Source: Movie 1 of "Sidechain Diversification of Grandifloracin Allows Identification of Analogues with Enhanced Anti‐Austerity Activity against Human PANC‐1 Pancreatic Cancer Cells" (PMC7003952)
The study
The authors make racemic analogues of grandifloracin with different sidechains and test them on the human pancreatic cancer cell line PANC-1, comparing nutrient-deprived medium (NDM) with normal rich medium (DMEM).

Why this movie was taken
To follow live PANC-1 cells in NDM with and without one analogue, (±)-12, which carries two 4-fluorobenzoate ester sidechains. Left panel, "Control": NDM only. Right panel, "Treated": NDM plus (±)-12. The dose is given as 10 µM in the methods and figure legend but 25 µM in the results text. Cells attached overnight in DMEM, were washed, put in the test medium and placed immediately in a CO2 incubator at 37 °C with a time-lapse microscope; both dishes were filmed in parallel. Images are greyscale, with no fluorescent marker described. One frame every 15 min for about 24 h; the printed clock is hours:minutes (00:00 to 23:45). The printed scale bar is 100 µm, which looks large for these cells, so sizes are uncertain.

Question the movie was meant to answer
How do the shape, movement and survival of PANC-1 cells in nutrient-deprived medium compare with and without (±)-12 over 24 h?

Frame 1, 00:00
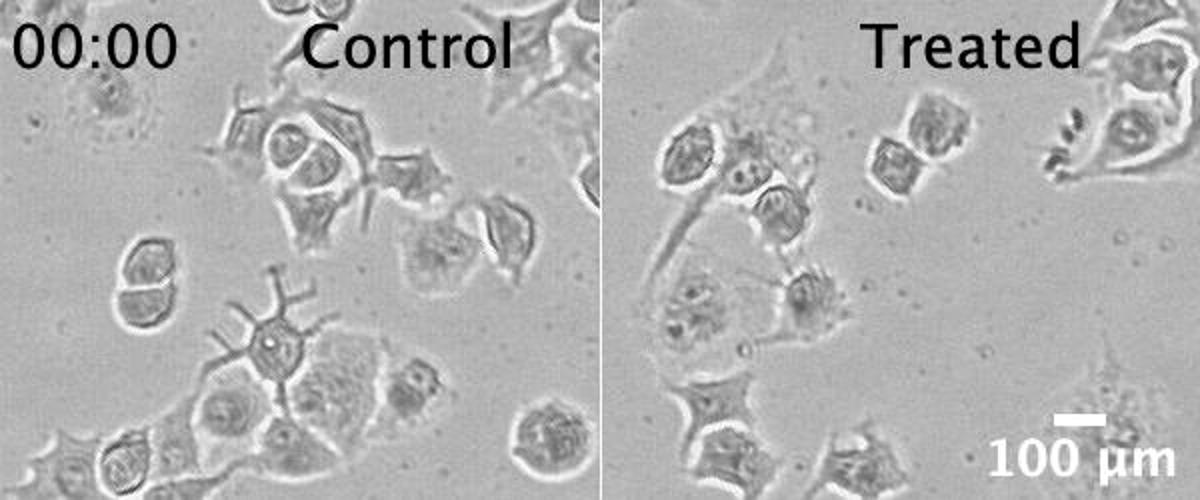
PANC-1 cells are human pancreatic carcinoma cells that attach through integrin adhesions, spread on actin-rich lamellae and crawl singly or in loose clusters. In rich medium, nutrients and growth factors sustain ATP supply, mTOR signalling and growth. In other work, PANC-1 survives unusually long without them, a tolerance called austerity that has been linked to Akt signalling and autophagy. Grandifloracin is reported to kill such cells selectively under starvation; this experiment asks whether (±)-12 likewise removes that tolerance. The control cells are starved too, so the comparison isolates the compound's effect on starving cells.

At time zero, both populations look largely viable and attached. Each mixes thin, broadly spread cells, whose nuclei and granular cytoplasm are visible, with angular or elongated cells and compact, rounded ones. Tight rounded pairs in both dishes could be recent daughters, but a still frame cannot establish division. One control cell holds a small body among branched, stiff-looking arms; these are probably processes left anchored as its edge retracted, perhaps after the wash, though active protrusion is possible. A long tail in a treated cluster suggests a polarised cell. Rounding therefore predates any lasting exposure and cannot by itself signify death; membrane blebbing, swelling or permanent loss of movement would be stronger evidence.

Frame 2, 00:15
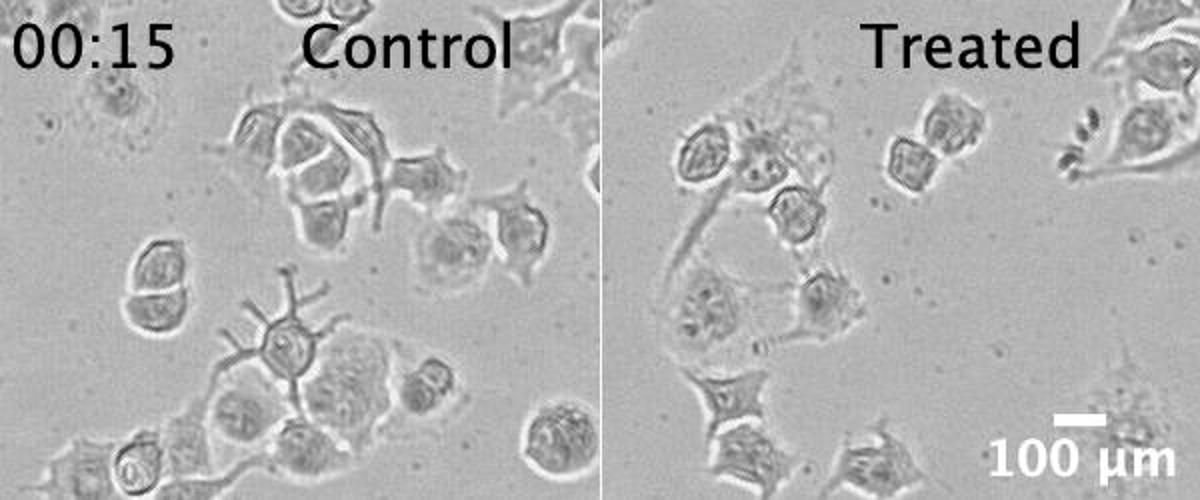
In the first 15 minutes both populations remain attached and keep remodelling their edges; neither shows widespread rounding, swelling or blebbing. The whole field shifts together in both dishes, so that displacement is stage movement rather than migration.

The clearest changes are in the control cluster. Two rounded cells nestled among their neighbours become more angular and press against each other, while the cell below draws in its pointed edges and becomes more compact. Actin protrusion, actomyosin contraction and adhesion turnover probably drive this reshaping, which shows that starved cells still have energy for it. The branched control cell keeps essentially the same arms, favouring anchored processes over active protrusions.

Treated cells change less: the spiny cell subtly reshapes its fringe, and the long tail stays extended. The compound may already be entering cells, but no toxic effect is visible, and so short an interval cannot establish reduced motility.

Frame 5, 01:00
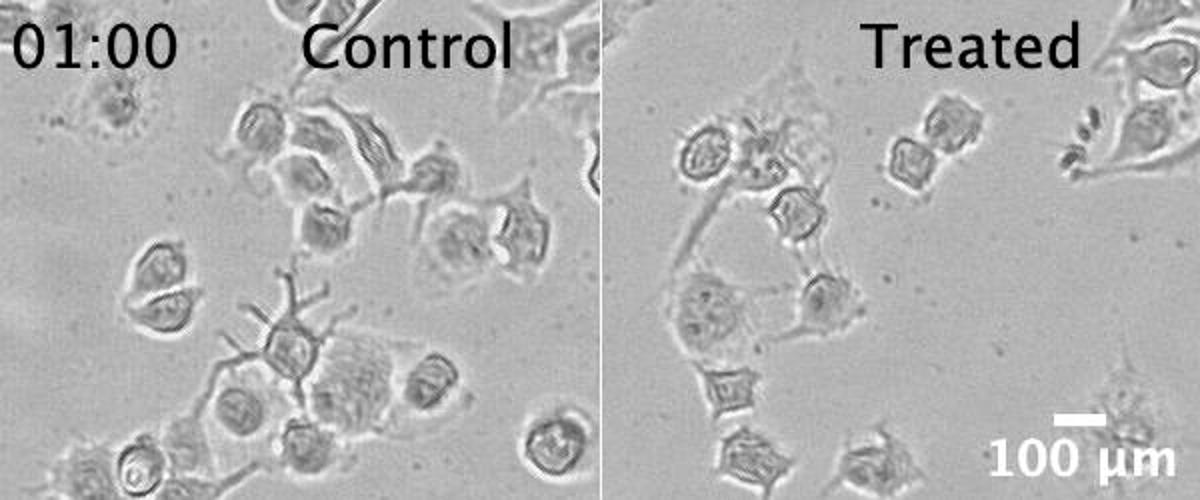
Over these 45 minutes the starved control cells keep remodelling their contacts, so they still have ATP for actin turnover and actomyosin contraction. In the control cluster, the two pressed-together cells slide past each other while the outer cell rounds up. The lower of the two pushes a thin, curved lamella into the gap, and the cluster loosens stepwise. In the isolated pair, the lower cell draws out pointed corners and curves around its partner without separating, probably by protruding along the dish while cell-cell adhesion holds. Other control cells become more compact, yet the branched cell's arms barely change, again suggesting anchored processes.

Treated cells are quieter but not inert. The small pair, the spiny cluster and the spiny bottom cell nearly hold their outlines. The angular cell near the bottom pulls in its corners, becomes a small square and draws away from the cell below, and the thinly spread chain cell above it starts to withdraw its skirt. Contractility therefore persists in some cells; reduced protrusion could be an early effect of (±)-12 or cell-to-cell variation. No treated cell clearly blebs, swells or detaches.

One rounded control cell, tucked between spread neighbours, turns brighter and sharper-edged and carries a small bud. It could be entering mitosis or starting to fail.

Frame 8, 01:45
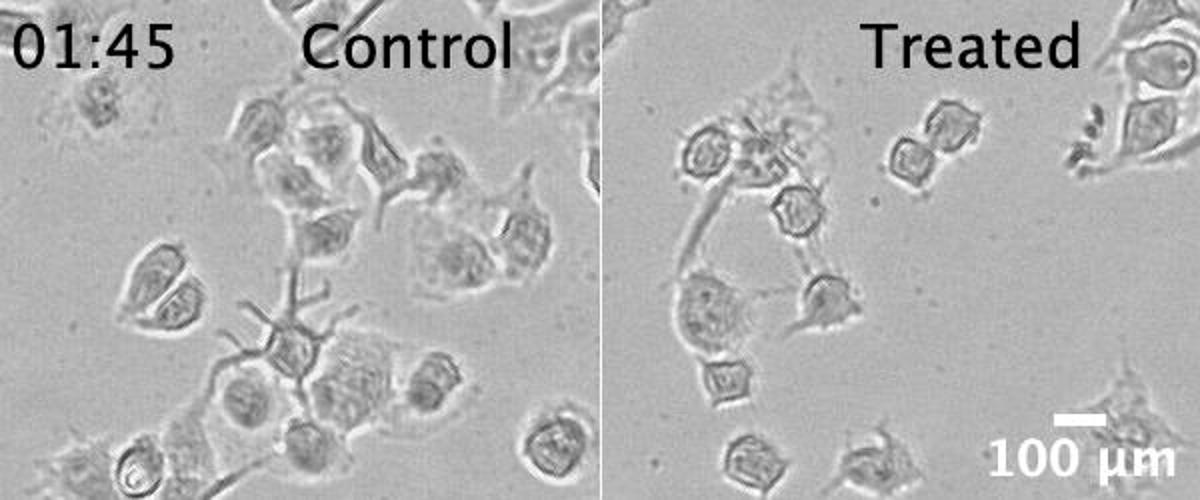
The starved control cells are now flattening and spreading as well as reshaping, so actin protrusion and new adhesion still continue without nutrients. In the control cluster, the compact cells flatten in turn, and the upper inner one surrounds itself with a thin lamella. The curved neighbour shortens and draws toward a pointed lower end, while the lowest cell becomes a wedge and meets the tip of the branched cell's still nearly fixed upper arm. The isolated pair lengthens and pivots until both cells lie side by side, their contact intact. A thinly spread cell beyond the cluster carries its nucleus steadily away from it, consistent with migration. One control cell differs: the rounded cell between spread neighbours stays bright, sharp-edged and capped by a bud, so it may be failing; mitotic rounding is not excluded.

Treated cells mostly tighten. The spread chain cell draws in its thin skirt until its outline is about a fifth smaller than at the start, the lowest angular cell withdraws its points, the small square one stays compact, and the long tail persists. Retraction without matching protrusion fits early impairment of spreading by (±)-12, perhaps through reduced energy supply, but different starting shapes could also contribute. No treated cell clearly blebs, swells or detaches, so death is not evident there.

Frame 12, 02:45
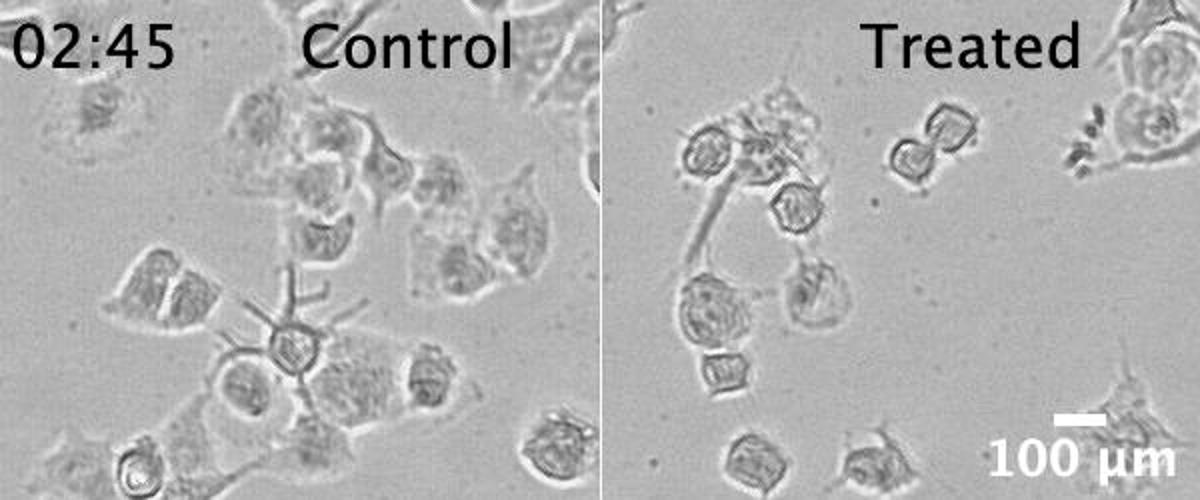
Several treated cells now appear to fail abruptly, the first evidence that (±)-12 removes starvation tolerance. In the crowded group beside the debris, the upper cell starts to pale by 02:15 and is rounded by 02:30; its neighbour rounds by 02:30 and pales as it swells by 02:45. The pointed cell in the chain keeps its angular shape until 02:30, then within 15 minutes becomes a pale, smooth disc with condensed-looking material off-centre. Swelling with sudden loss of contrast suggests water entry and diluted cytoplasm, as in lytic, necrosis-like death. ATP depletion and failing ion pumps could cause this; in other work a different anti-austerity compound drained ATP from starved PANC-1 cells [PMC5666428]. Without a viability dye, membrane rupture is unproven. Healthy flattening is less likely for the chain cell, which shows no ruffled lamella. Most other treated cells stay compact and nearly still.

Starved controls keep working: the inner cluster cell extends a broad lamella outward, the cell beneath becomes cupped around it, and the isolated pair flattens and splays. The large round control cell grows an irregular edge, ruffling or blebbing, so starvation stress is possible there.

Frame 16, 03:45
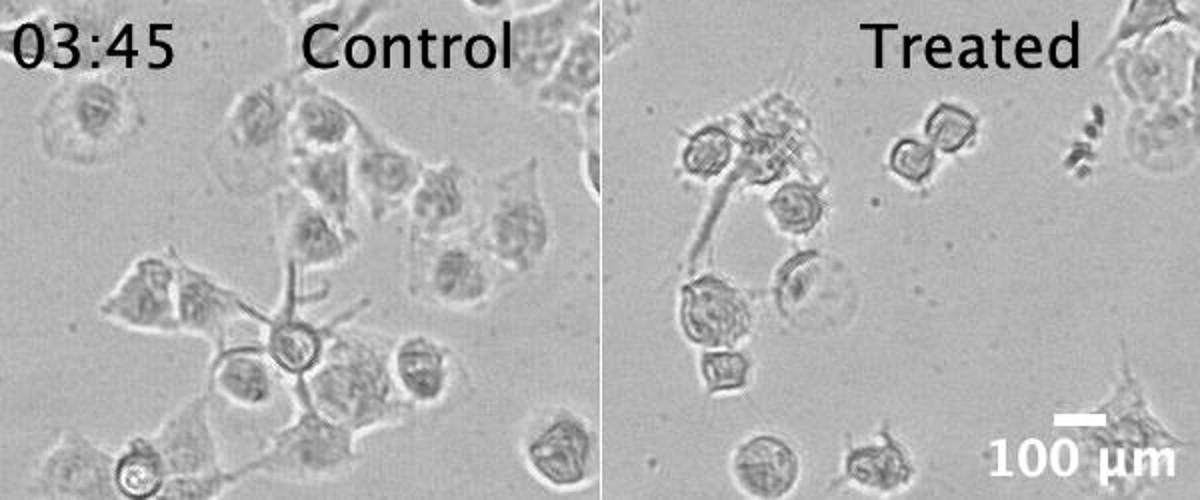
The treated cells keep failing one by one, which strengthens the lytic reading and argues against healthy spreading. The chain cell's clear, smooth-edged side balloons further, while its denser contents stay pushed into a crescent. Water is probably entering faster than weakened ion pumps can correct, lifting membrane away from the cytoskeleton. The lower cell beside the debris keeps its long basal process until 03:15, then loses it and most of its contrast by 03:30, leaving a faint disc. The lowest angular cell rounds within that same interval and smooths by 03:45, possibly an early stage of swelling, though it retains contrast. The compact cell below the spiny cluster also loses the coarse texture of its centre by 03:45, while keeping its size. Other treated cells stay nearly motionless, so survival is uneven.

Starved controls instead continue to spread. The inner cluster cell stretches into a wedge, the cupped cell beneath flattens, and their upper neighbour holds a broad lamella. One cell of the isolated pair reaches the branched cell's arm. The large round control cell's ragged edge becomes smoother, making progressive death blebbing less likely.

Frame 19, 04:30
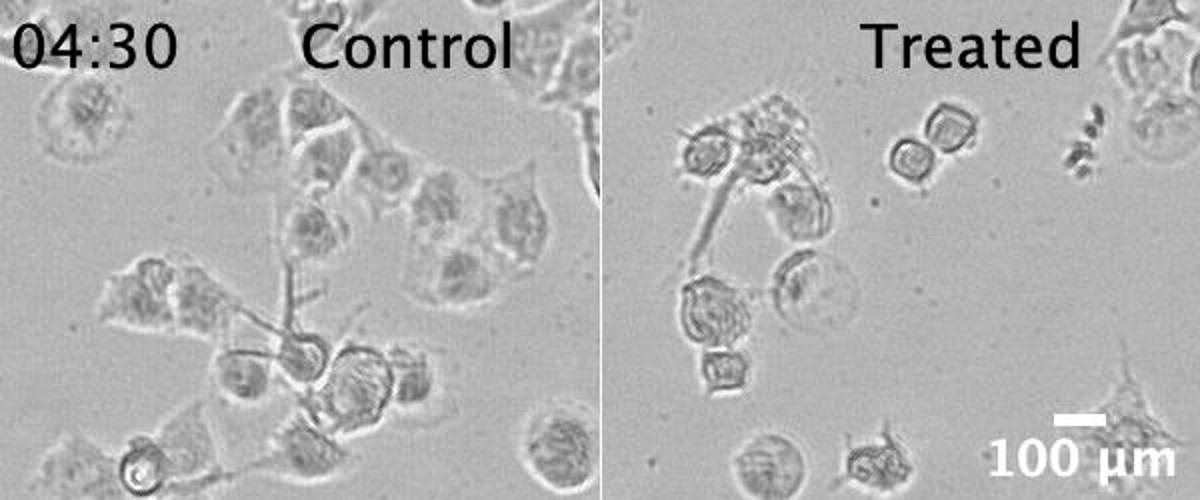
Another treated cell fails by the same swelling route, so (±)-12 keeps killing starved cells asynchronously. The cell below the spiny cluster has lost its coarse texture by 04:00, and by 04:15 it is enlarged, with a smooth, pale bulge on the side away from its denser contents. Failure here takes two or three frames rather than one. Ion-pump failure and water entry remain the probable cause. The lowest round cell also enlarges and pales, supporting its earlier reading as incipient swelling. The chain cell's expansion has slowed, perhaps because its membrane now leaks and the osmotic gradient is dissipating.

Among starved controls, the broad cell beside the branched cell draws in its margins by 04:00 and becomes a thick, rounded body by 04:15. It does not turn pale, so contractile retraction is likelier than lysis; mitotic rounding is possible, but no aligned chromosomes are visible. The branched cell's body shifts toward it and becomes teardrop-shaped while its lower arm disappears, probably because neighbour contacts pull on it. The cluster's other cells continue reshaping. The small bright, capped control cell neither divides nor respreads after more than three hours, which makes mitosis unlikely and injury more so.

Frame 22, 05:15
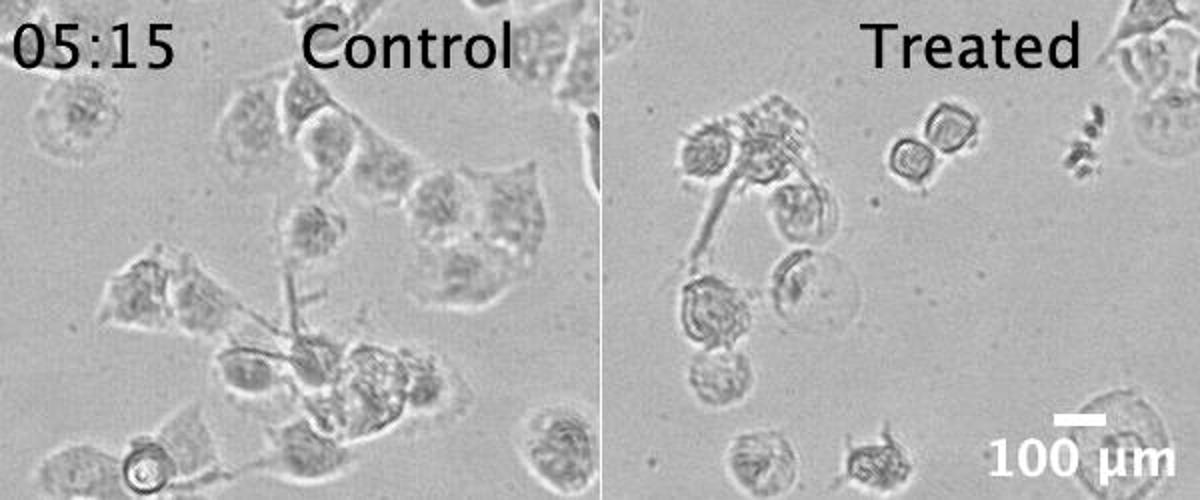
Two more treated cells swell abruptly, and both the compact and the spread forms prove vulnerable to (±)-12. The small square cell in the chain softens slightly by 04:45, then by 05:00 becomes a larger, paler, lumpy disc. The spiny, spread cell under the scale bar keeps its points until 05:00, yet by 05:15 it is a broad, smooth-edged pale disc. Losing its anchored spikes within one frame fits cytoskeletal detachment and water influx after ion-pump failure better than spreading, though membrane rupture remains unproven. The lowest round cell shrinks slightly, perhaps because its membrane now leaks, while the chain's first swollen cell stays static.

Starved controls keep their contractility and adhesion. The thick cell beside the branched cell becomes irregular and lobed from 05:00; it shows no cleavage furrow, so respreading or blebbing is likelier than division. The branched cell's body flattens and turns angular, and the upper cluster cell is drawn into a triangle against its neighbours.

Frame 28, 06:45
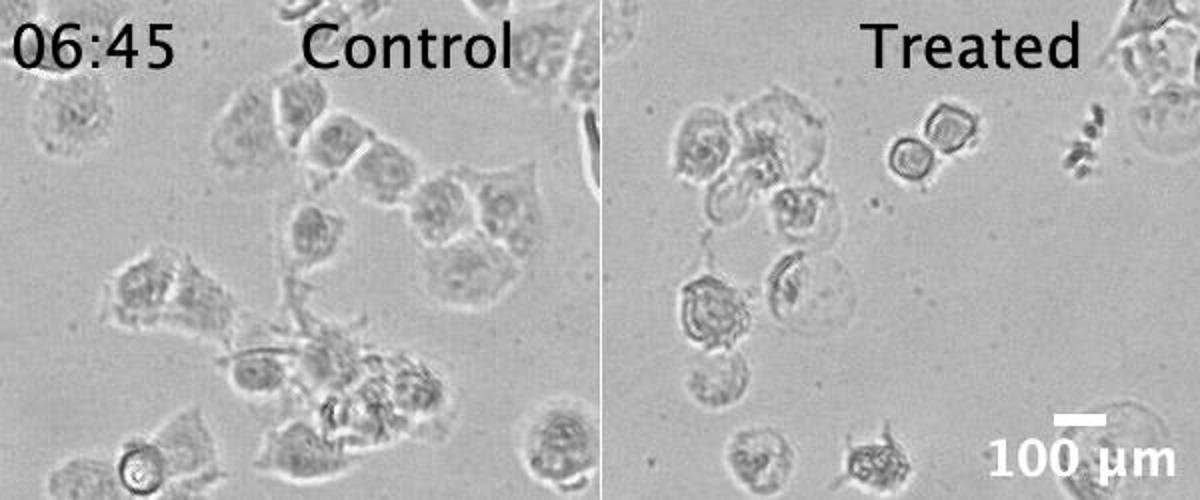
The treated spiny cluster, among the most stable cells so far, now fails, so holding anchored processes for hours only delayed the effect of (±)-12. The compact cell at its outer side goes first and gradually: its crisp rim softens by 05:30–05:45, and by 06:15 it is larger and smoother. The central spiny cell still holds its fringe at 06:15; by 06:30 the fringe flattens and the long tail pales, and by 06:45 that cell is a broad, pale balloon and the tail has gone, leaving a rounded lobe and a fine thread toward the cell below. Probably the cortex loses its hold on the membrane as water enters, and the tail's cytoplasm collapses toward the body. These two touching cells fail within about an hour, but the third contact of the group had swollen two hours earlier, so contact alone does not synchronise death. The small upper pair, the ruffled chain cell and the spiny bottom cell remain compact; stillness alone cannot show they are viable.

Starved controls differ: the lowest cluster cell withdraws its long process between 06:00 and 06:15 yet stays angular and textured, fitting contractile detachment. The branched cell's body spreads as its rigid arm thins, and the lobed neighbour breaks into coarser folds, ruffling or blebbing without paling. The large round control cell forms small buds along its lower edge from about 05:45–06:00, possibly stress blebs.

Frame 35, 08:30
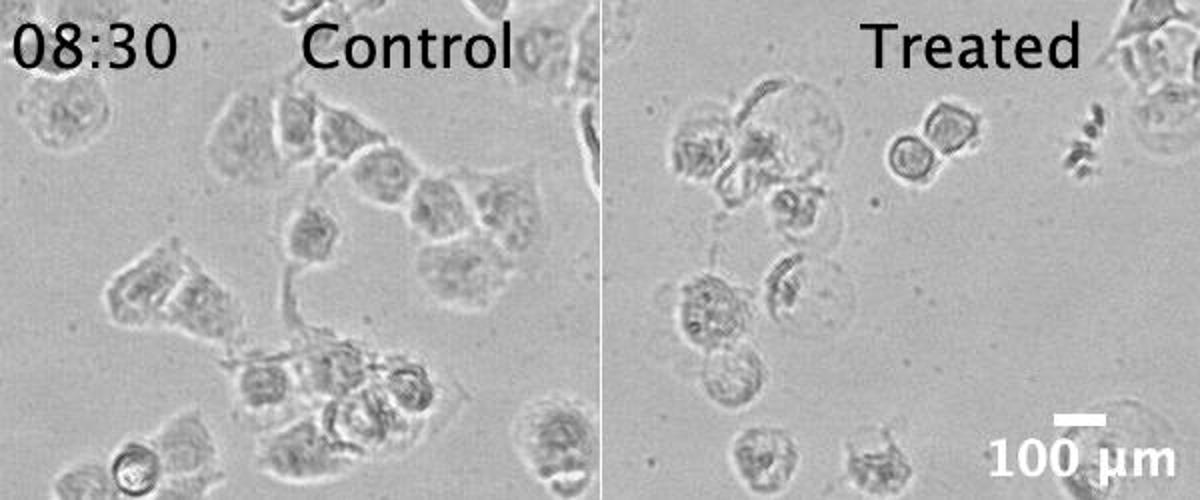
More textured, spiny treated cells now fail, so (±)-12 reaches cells that had held their shape for hours. The spiny bottom cell keeps its points until 07:00, then loses most of them and pales by 07:30, later showing a faint bulge. The ruffled chain cell is unchanged at 08:00, but by 08:15 its folds have smoothed and pale blebs surround a granular centre. Its membrane is probably lifting off a failing cortex as water enters. In the same frame the small swollen cell beneath it, already still, is pushed aside by about a fifth of its width, as expected if the failing cell suddenly gains volume. The ballooned cell of the spiny cluster enlarges and gains a dense marginal crescent by 07:30, repeating the first chain cell's pattern, while the lobe beside it crumples. The small upper pair stays compact, and its viability remains unknown.

Most starved controls keep remodelling without such swelling. The isolated pair trades its ragged fringe for firmer, angular borders, and cells in the upper chain become pointed. The lobed group separates into clearer bodies around a thin lamella, but the bright, lobed body at its centre does not respread; ruffling and blebbing injury both remain possible. The large round control cell's lower bud enlarges, so stress is possible there too.

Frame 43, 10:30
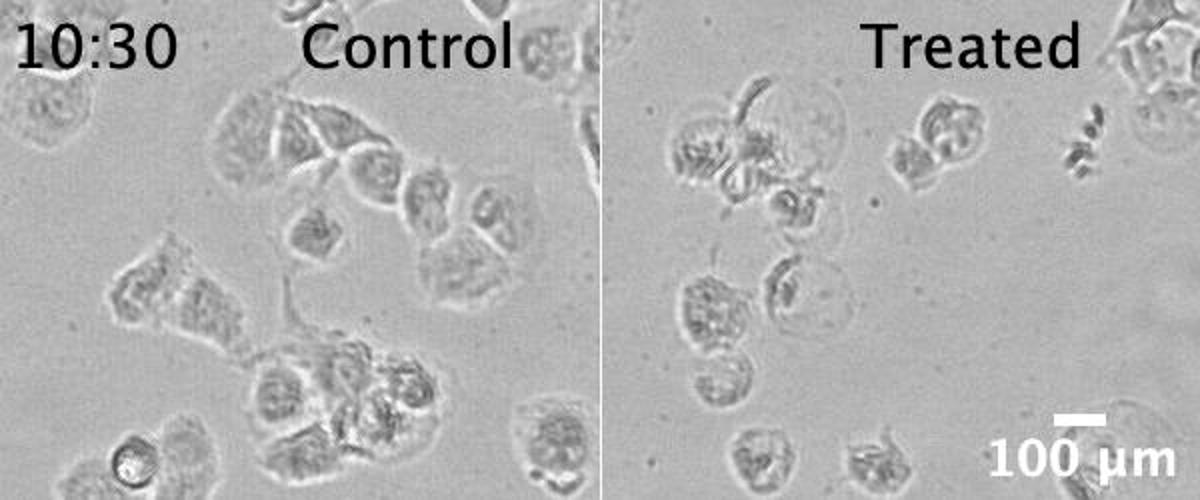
The compact small upper pair now fails, so resisting (±)-12 for over eight hours only delayed its effect. The lower cell loses its crisp rim by 08:45. By 09:15 it is shrunken and crumpled, while its partner has swollen into a larger, lobed body with clear compartments. That sudden loss of shape suggests both were still intact until then; energy failure and water entry probably drive the swelling, and early membrane leakage may explain why one collapses instead. Afterward neither changes much, and the earlier balloons also stay still, like inert remains. One angular, spread cell above the debris still keeps its taut outline.

Starved controls keep remodelling. The branched cell's upper arm thins, then ends in a free tip by 10:30, probably as its distal adhesion releases. The control cell beside the branched body broadens and rounds without paling, chain cells lengthen, and the isolated pair stretches toward the cluster. Starvation stress remains possible: the large round cell's lower lobes become small, bead-like buds, one spread cell at the chain's end now shows denser contents within a pale margin, and the small bright, rounded control cell has shrunk to a nearly smooth sphere.

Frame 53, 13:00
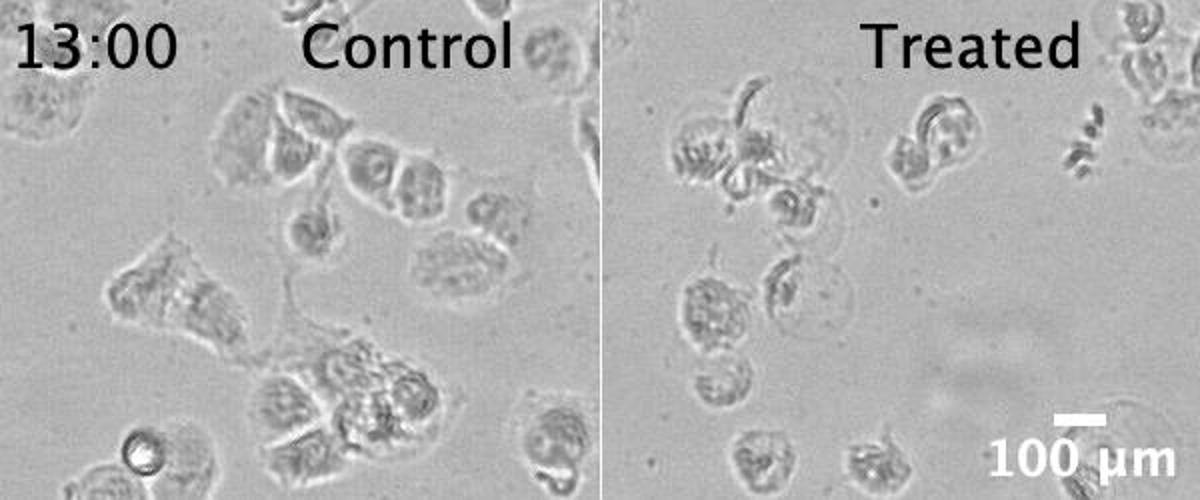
The last treated cell in view with a taut, angular outline now fails, nearly nine hours after its neighbours in the group beside the debris. Its pointed process is already blunting at 11:00; by 11:15 the cell has rounded, and over the next hour a pale lobe swells from it while its contents condense into a dense crescent. This is the route seen in the other treated cells, so energy failure and water entry under (±)-12 probably explain it too. In the small upper pair, the swollen cell's contents settle into a dense marginal crescent, repeating the earlier balloon pattern. The older swollen cells barely change, consistent with dead remains, though no viability marker confirms this.

Starved controls keep trading contacts. The upper chain cell shortens and pulls its tip off its neighbour, while two chain cells press together. The two cells beneath the branched cell meet along a straighter border, and the isolated pair stays flat and joined. The chain-end cell's pale margin recedes while its texture persists, arguing against lytic swelling. The large round control cell still carries buds along its lower edge. The small bright, spherical control cell moves abruptly by 13:00 relative to its neighbours, suggesting that it is only loosely attached and probably dead or dying.

